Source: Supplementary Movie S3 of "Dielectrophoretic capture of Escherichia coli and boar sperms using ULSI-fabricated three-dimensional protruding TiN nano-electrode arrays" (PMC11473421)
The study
The authors build a chip by a semiconductor CMOS process, carrying arrays of protruding titanium nitride nano-electrodes about 200 nm wide, and test how bacteria and boar sperm respond to alternating electric fields (dielectrophoresis, DEP) at different voltages and frequencies. Metal wires are buried under silicon nitride; only the electrode tips are exposed. Electrodes are arranged in hexagonal unit blocks with inner and outer rings, 15 µm apart on the sperm chip; the alternating current is applied between the rings.

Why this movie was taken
It shows Landrace boar sperm in low-conductivity DEP buffer (diluted to 7 million per mL). A 20 µL drop is placed on the chip under a coverslip and filmed through a microscope; no stain or fluorescent marker is mentioned. A title card reads 3 MHz, 9 Vpp, "Turn on"; an on-screen label gives the field state ("Off" in the last frame). Single view, playback 2x, scale bar 15 µm, no clock.

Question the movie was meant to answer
How do the sperm move and where are they relative to the chip pattern, with the field on and off?

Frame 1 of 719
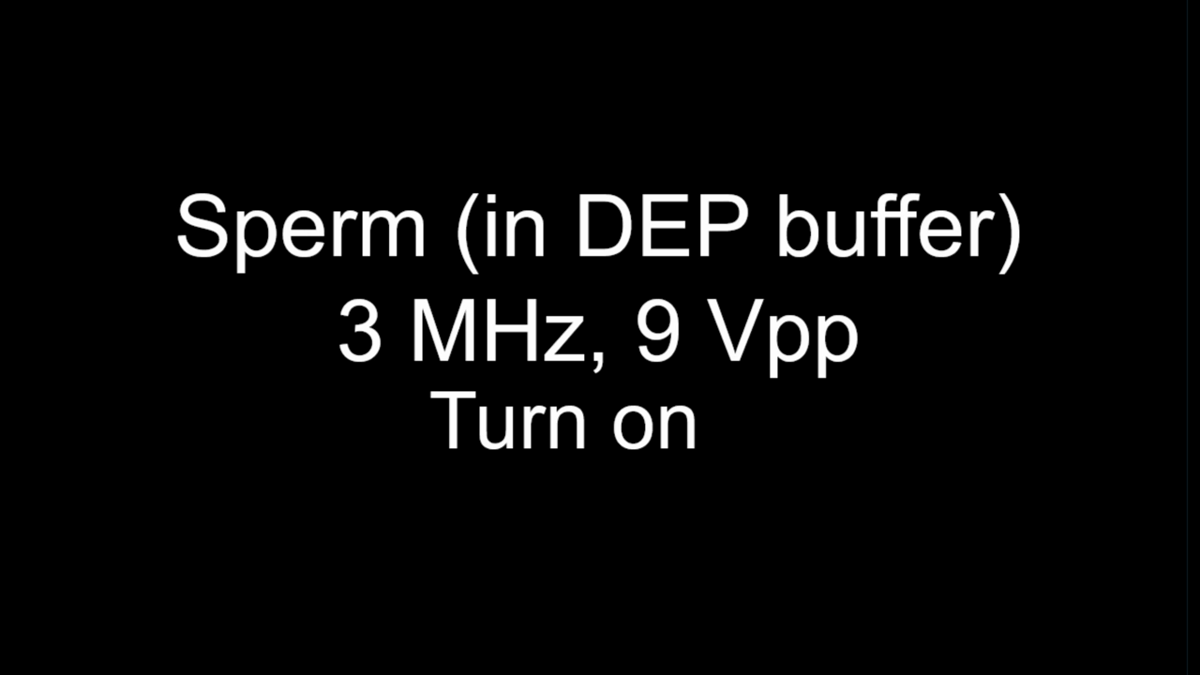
Boar sperm are self-propelled cells: a flattened head, roughly 8-9 µm long, carries condensed DNA and the acrosome, the midpiece holds mitochondria, and dynein motors sliding the microtubules of the axoneme bend the long flagellum. Near a surface such as this chip, live sperm usually swim along it, while dead or immotile ones settle or drift.

The experiment adds an outside force to this swimming. In an alternating field each cell becomes polarised, and a non-uniform field then pulls or pushes it. At low frequency the intact plasma membrane acts as an insulator, so cells in general tend to be repelled from strong field. In the megahertz range, the field couples through the membrane capacitance into ion-rich cytoplasm, which conducts better than this dilute buffer. At 3 MHz, sperm would therefore probably be drawn toward the electrode tips, where the field is steepest. The 15 µm spacing exceeds a head's length but is well short of a whole sperm, so head and tail could feel different forces. The test is whether that pull can overcome flagellar thrust.

No cells are visible yet: the card gives only the buffer, 3 MHz, 9 Vpp and "Turn on", so motility, viability and starting positions remain unknown.

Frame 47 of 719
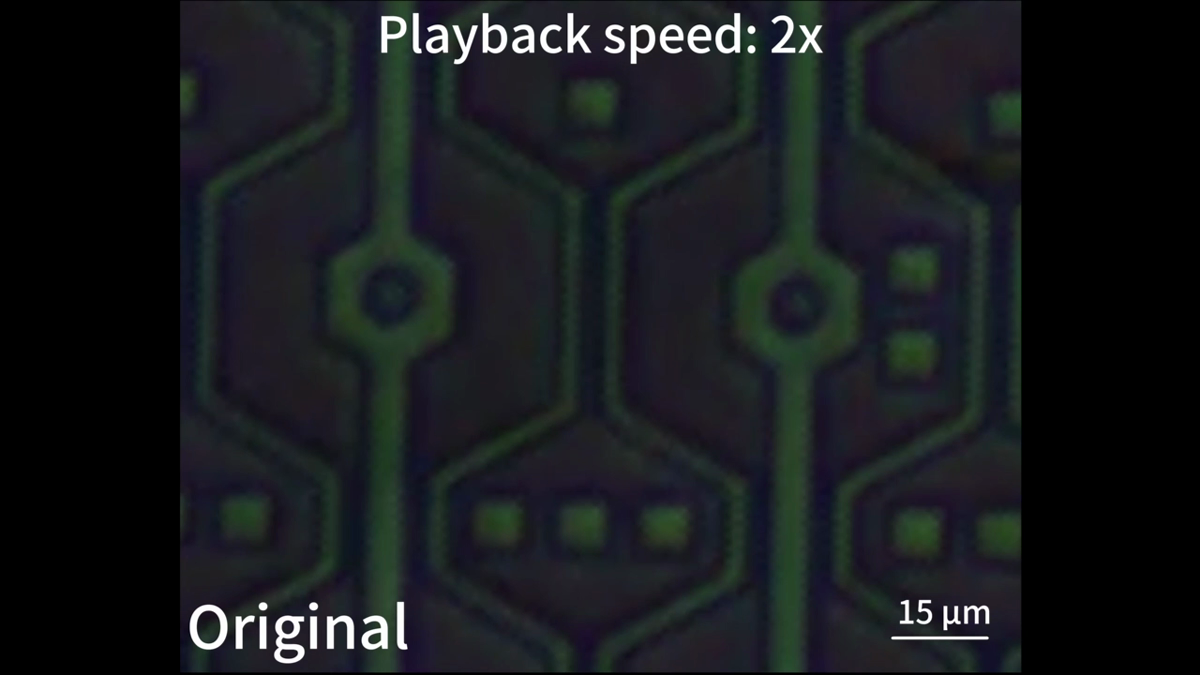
At least one sperm is already at the chip surface before the field is applied: with the label reading "Original", a faint dark body crosses the upper outer ring at the far side of the right unit, close to the edge of the view. It is thin and slightly defocused, as an unstained sperm over a patterned chip would be. One frame cannot show whether it is swimming.

Few cells are expected: the view spans about 130 by 100 µm, and at 7 million per mL a liquid layer a few tens of micrometres deep would hold only a handful. Those swimming above the focal plane would be nearly invisible.

A boar sperm, roughly 45-50 µm long, would stretch from an inner ring past the outer ring. This one lies by an outer ring with no field, a first warning that nearness to the electrodes does not by itself mean capture. The inner rings and the remaining outer rings carry no visible cell.

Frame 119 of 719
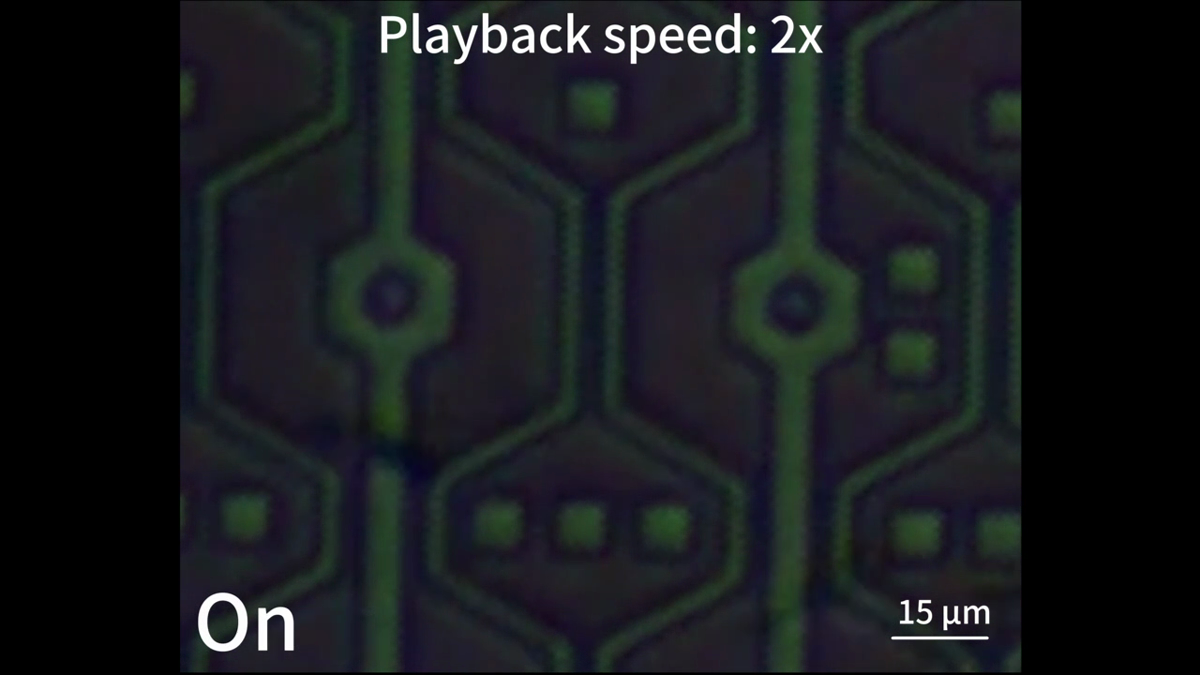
Before the field comes on, at least three motile sperm are already turning across this part of the chip. One stays at the far upper corner of the right unit's outer ring, at the edge of the view, for about 25 frames, its centre mostly within 5 µm or so while its body keeps changing angle; it then runs down that unit's far side, past the pads, and away. A second crosses the lower right region and sinks out of view along the buried wire. A third enters beside the left wire at the lower edge and reaches the space below and beside the left inner ring, where it too keeps turning. The rapid changes of angle fit flagellar beating better than drift.

This is a useful control: a sperm can hover and rotate beside an outer ring with no field applied.

Just as the label changes to "On", a dark body lies across the buried wire below the left inner ring. It is probably the third cell, which was about 20 µm away two frames earlier. Being near a ring corner as the field starts is not yet capture; staying there longer than a free swimmer would be the evidence for DEP holding.

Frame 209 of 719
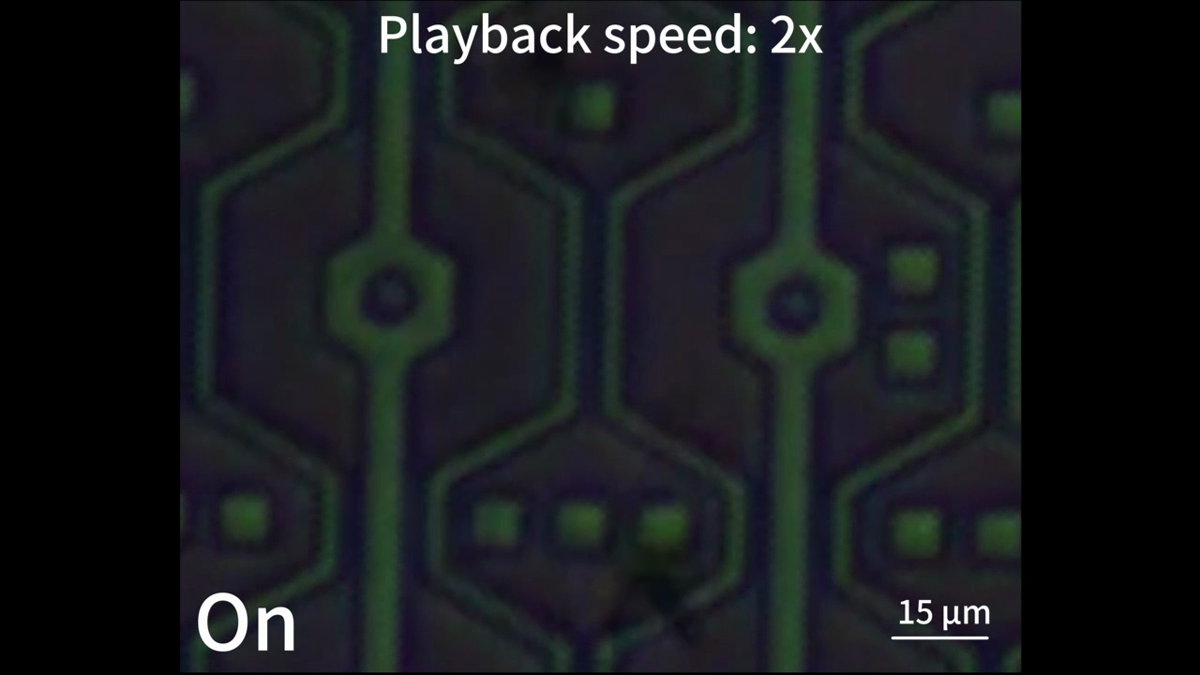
With the field on, one sperm now stays beside the electrodes while turning continually. From its starting place below the left inner ring it remains between the buried wire and the near side of the lower unit's outer ring for roughly 60 frames, changing angle at almost every view and creeping only about 20 µm along that side. It is neither pinned nor crossing freely. It then moves into the lower unit, passes the pads and ends at the unit's far lower side, where it overlaps a second sperm that had come in from that side.

Other sperm are less affected. One enters near the right unit's far upper outer ring, travels about 50 µm along the upper edge, turns beside the upper pad for a few views and leaves; another appears near the same pad at the end.

Slow creep with constant turning along a ring fits attraction to the tips opposed by flagellar thrust. In the same group's later work, boar sperm counted as captured either hovered in the active region or spun on an electrode, and the most vigorous cells often escaped (PMC11983159). But a cell also hovered by an outer ring before the field, so this is suggestive, not proof.

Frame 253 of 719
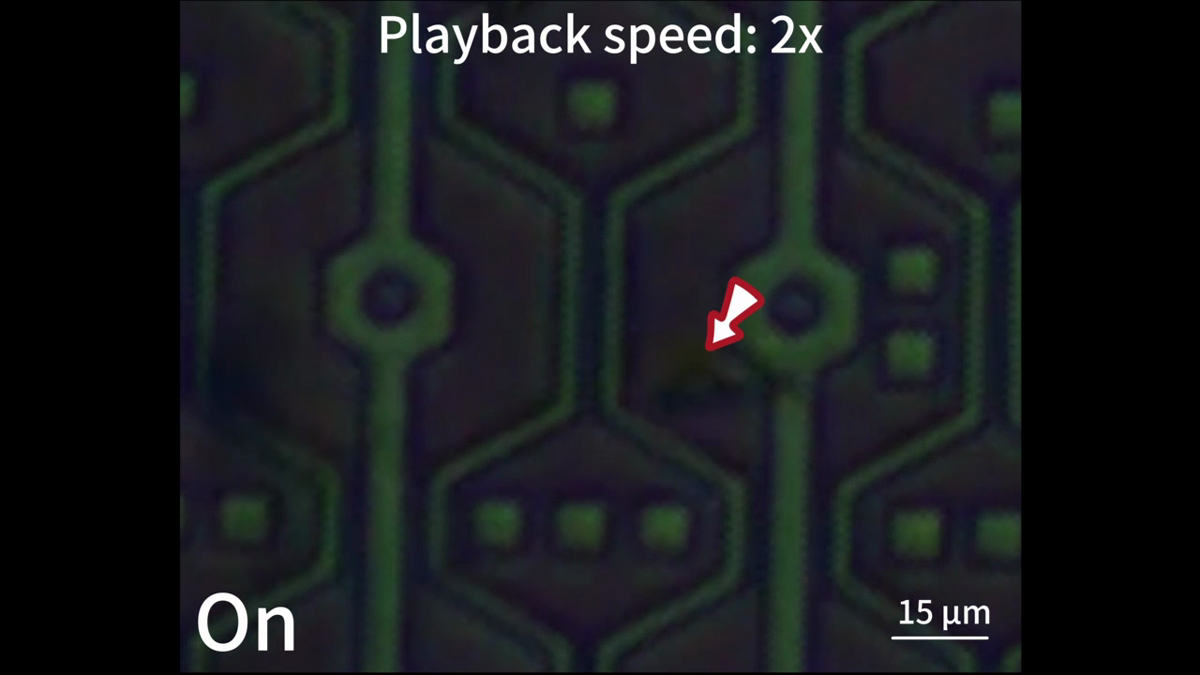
A sperm is now lingering in the gap between the right unit's inner ring and lower-left outer ring. It has come up out of the lower unit, crossing the shared ring slope as the cell it had overlapped leaves over the lower edge. Once inside, it keeps turning, from steep to upright to slanting, with its centre mostly within about a head's length. The authors' arrow now marks this place. A freely swimming boar sperm would usually have crossed such a gap by now.

A second sperm complicates the picture: it swims in from the far side of the right unit, passes the inner ring and meets the first in the same gap. For a few views two bodies overlap, and afterwards usually only one is clear, so which of them the arrow follows cannot be told.

The turning suggests a motile cell perhaps tethered at one part, with its flagellum swinging the rest. Attraction to the tips would explain this, and the induced dipole could also tend to turn an elongated head along the field. Tight circling or sticking remain possible. Meanwhile another sperm drifts along the left unit's upper outer ring before fading, and one more enters the left unit from the near edge, so any hold is selective.

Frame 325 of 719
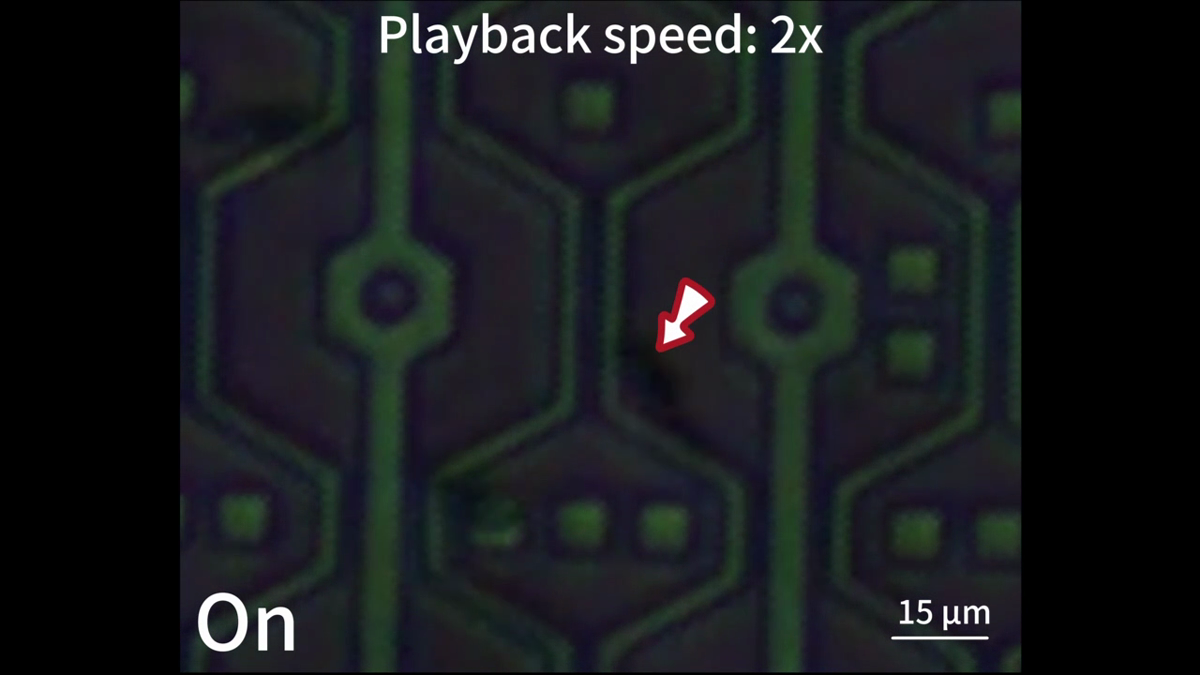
The marked sperm keeps turning in the gap between the right unit's inner and outer rings, then shifts to the paired outer rings. Its body slants, stands upright and lies crosswise within about 12 µm for some 40 frames, and sometimes a thin extension, probably flagellum, crosses the border. It then moves over the paired rings toward the left unit, about 20 µm from where it was.

Several other sperm pass through. One comes from the left unit's outer side over the left inner ring, crosses the paired rings and leaves past the upper pad, slowed by none of the electrodes. Another climbs the left wire, touches the inner ring and goes. A third lies beside the right wire, then swims to the lower junction of the two units and meets the marked cell there. The two bodies overlap for a few views before one goes to the left unit and the other returns just inside the right unit, by the authors' arrow.

The arrowed cell may therefore not be the original one. The wider movement weakens my idea of a fixed tether; attraction to the tips that slows and bends a swimmer's path fits better, as would circling along the surface.

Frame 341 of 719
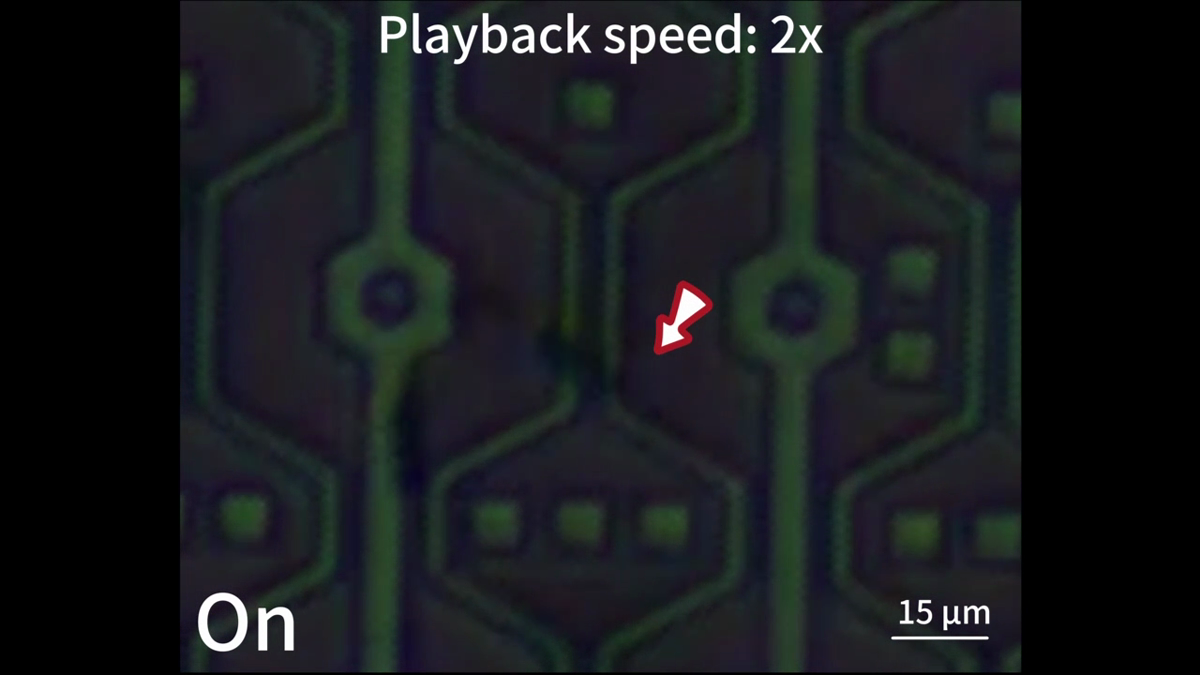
At least two sperm are now active close to the chip, and both keep turning rather than being pinned. The one that was probably beside the arrow crosses the paired outer rings into the junction between the two units, about 15 µm away. There its body slants one way, then the other, then back, moving by less than about a head's length. The second passes from the lower pad across the outer-ring slope to the left inner ring, lying crosswise below it and then upright along its wire. Two similarly dense bodies seen together favour two cells over the head and tail of one.

Repeated reorientation suggests their flagella are still beating. Attraction at the junction, where tips of two outer rings lie close together, could be confining the first cell, and the inner ring perhaps the second. But neither holds a fixed angle, which weakens my idea that the field aligns the head. Tight circling at the surface remains possible; release when the field goes off would be the better test.

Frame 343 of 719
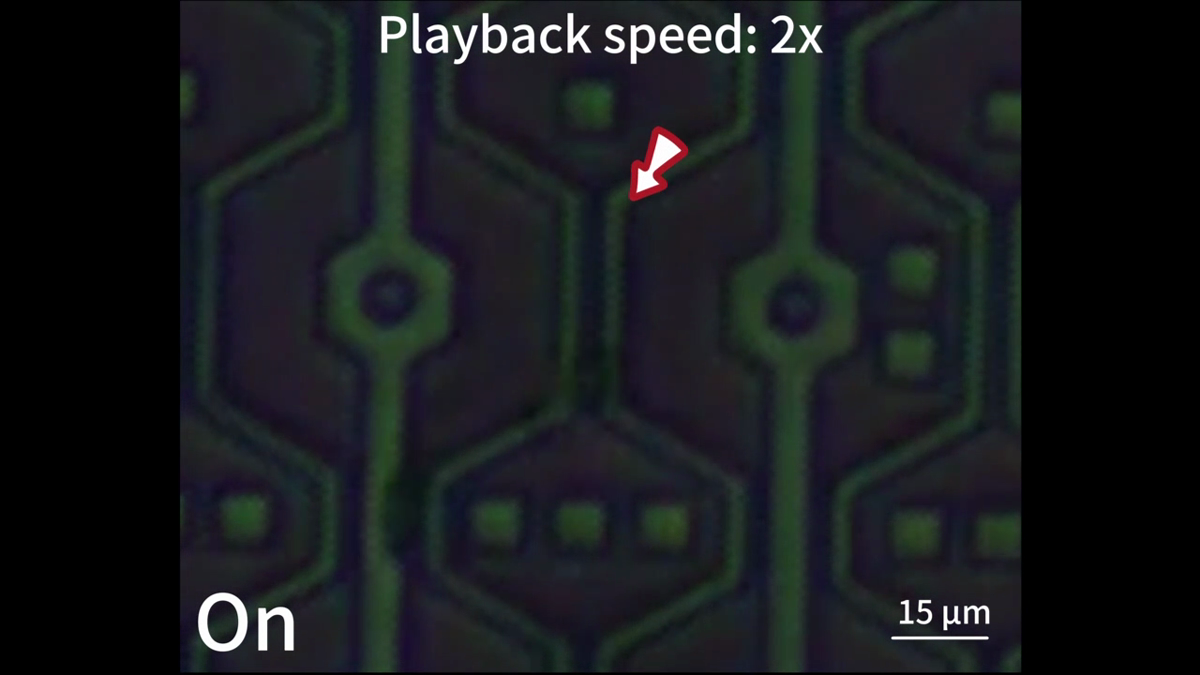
The sperm at the junction stays between the paired outer rings, moving only about 7 µm in two frames while its body dims. It has probably rolled its flat head or tilted slightly through the shallow focus, as a beating cell at the surface would. So short an interval neither supports nor rules out a hold by the tips there.

The second sperm has meanwhile moved down the buried wire, by roughly a head's length, to lie beside the neighbouring outer-ring corner. That step fits flagellar swimming, perhaps aided by attraction to the tips, but one displacement cannot separate the two.

The authors' arrow now points to the upper end of the paired rings, where no distinct cell is visible, so its jump alone does not show that a sperm travelled there.

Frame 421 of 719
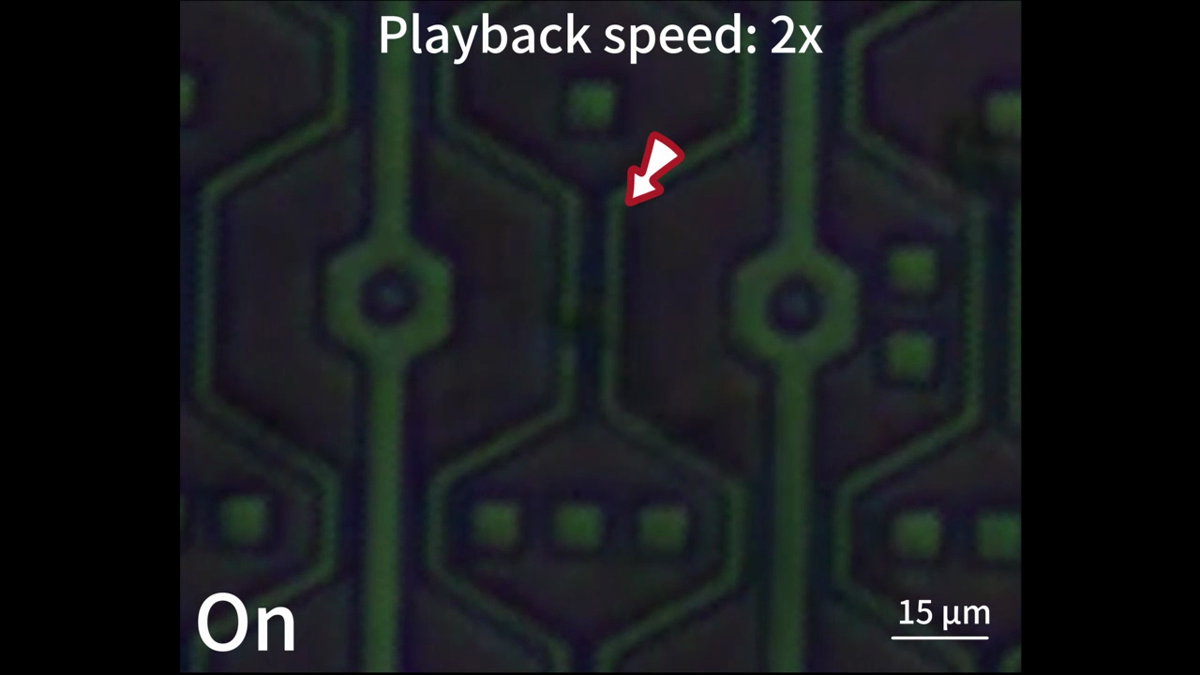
The marked sperm now stays by the upper half of the paired outer rings, mostly within 6 µm or so of one place, while it keeps turning. From the junction it moves up to the left unit's border, and there its denser end, probably the head, lies on or just inside the ring while a thinner extension points up, down or toward the left inner ring in different views. This supports the arrow better than I allowed last time. A few short excursions into the left unit each end back at that border.

The second sperm behaves differently: it loops widely round the left inner ring and its wire, from side to side and below, over some 40 µm. A third body joins it briefly there. One of them then meets the marked cell inside the left unit before moving off across the lower ring slope. Another sperm arrives near the far right unit's upper outer ring.

Repeated returns to one border fit attraction that holds or recalls the head against flagellar thrust. The looping neighbour shows that the same field does not confine every sperm that comes close. Surface circling is not excluded, and the changing angles weaken steady field alignment.

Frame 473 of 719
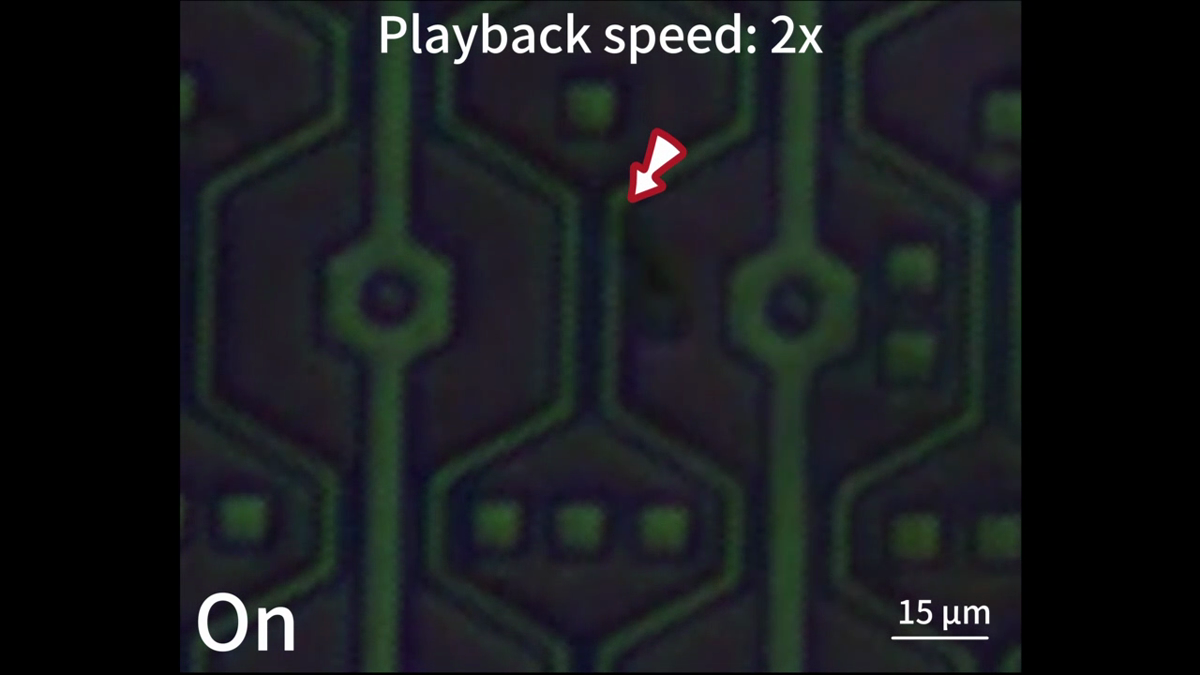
The marked sperm gives the best sign so far of being held at one end. Its denser end, probably the head, stays on or beside the paired outer rings just below the arrow, mostly within about 5 µm, while its flagellum swings right round: down toward the left inner ring, then across to the right inner ring, then up past the ring corner. The last view has it slanting inward from the right unit's border.

This revives the tether idea I had weakened: attraction to the tips could hold the head while the beating flagellum turns the rest. In the same group's later work, captured boar sperm rotated in the active region, and the head was judged to feel more force than the tail (PMC11983159). No attached point is resolved, though, and a sperm hovered and turned about as tightly by an outer ring before the field came on, so this need not be DEP.

Another sperm touches the right inner ring, passes under the marked cell to the lower pads and leaves along the right wire, so it is not retained. The second sperm no longer circles the left inner ring, and one at the far right unit's upper ring also goes.

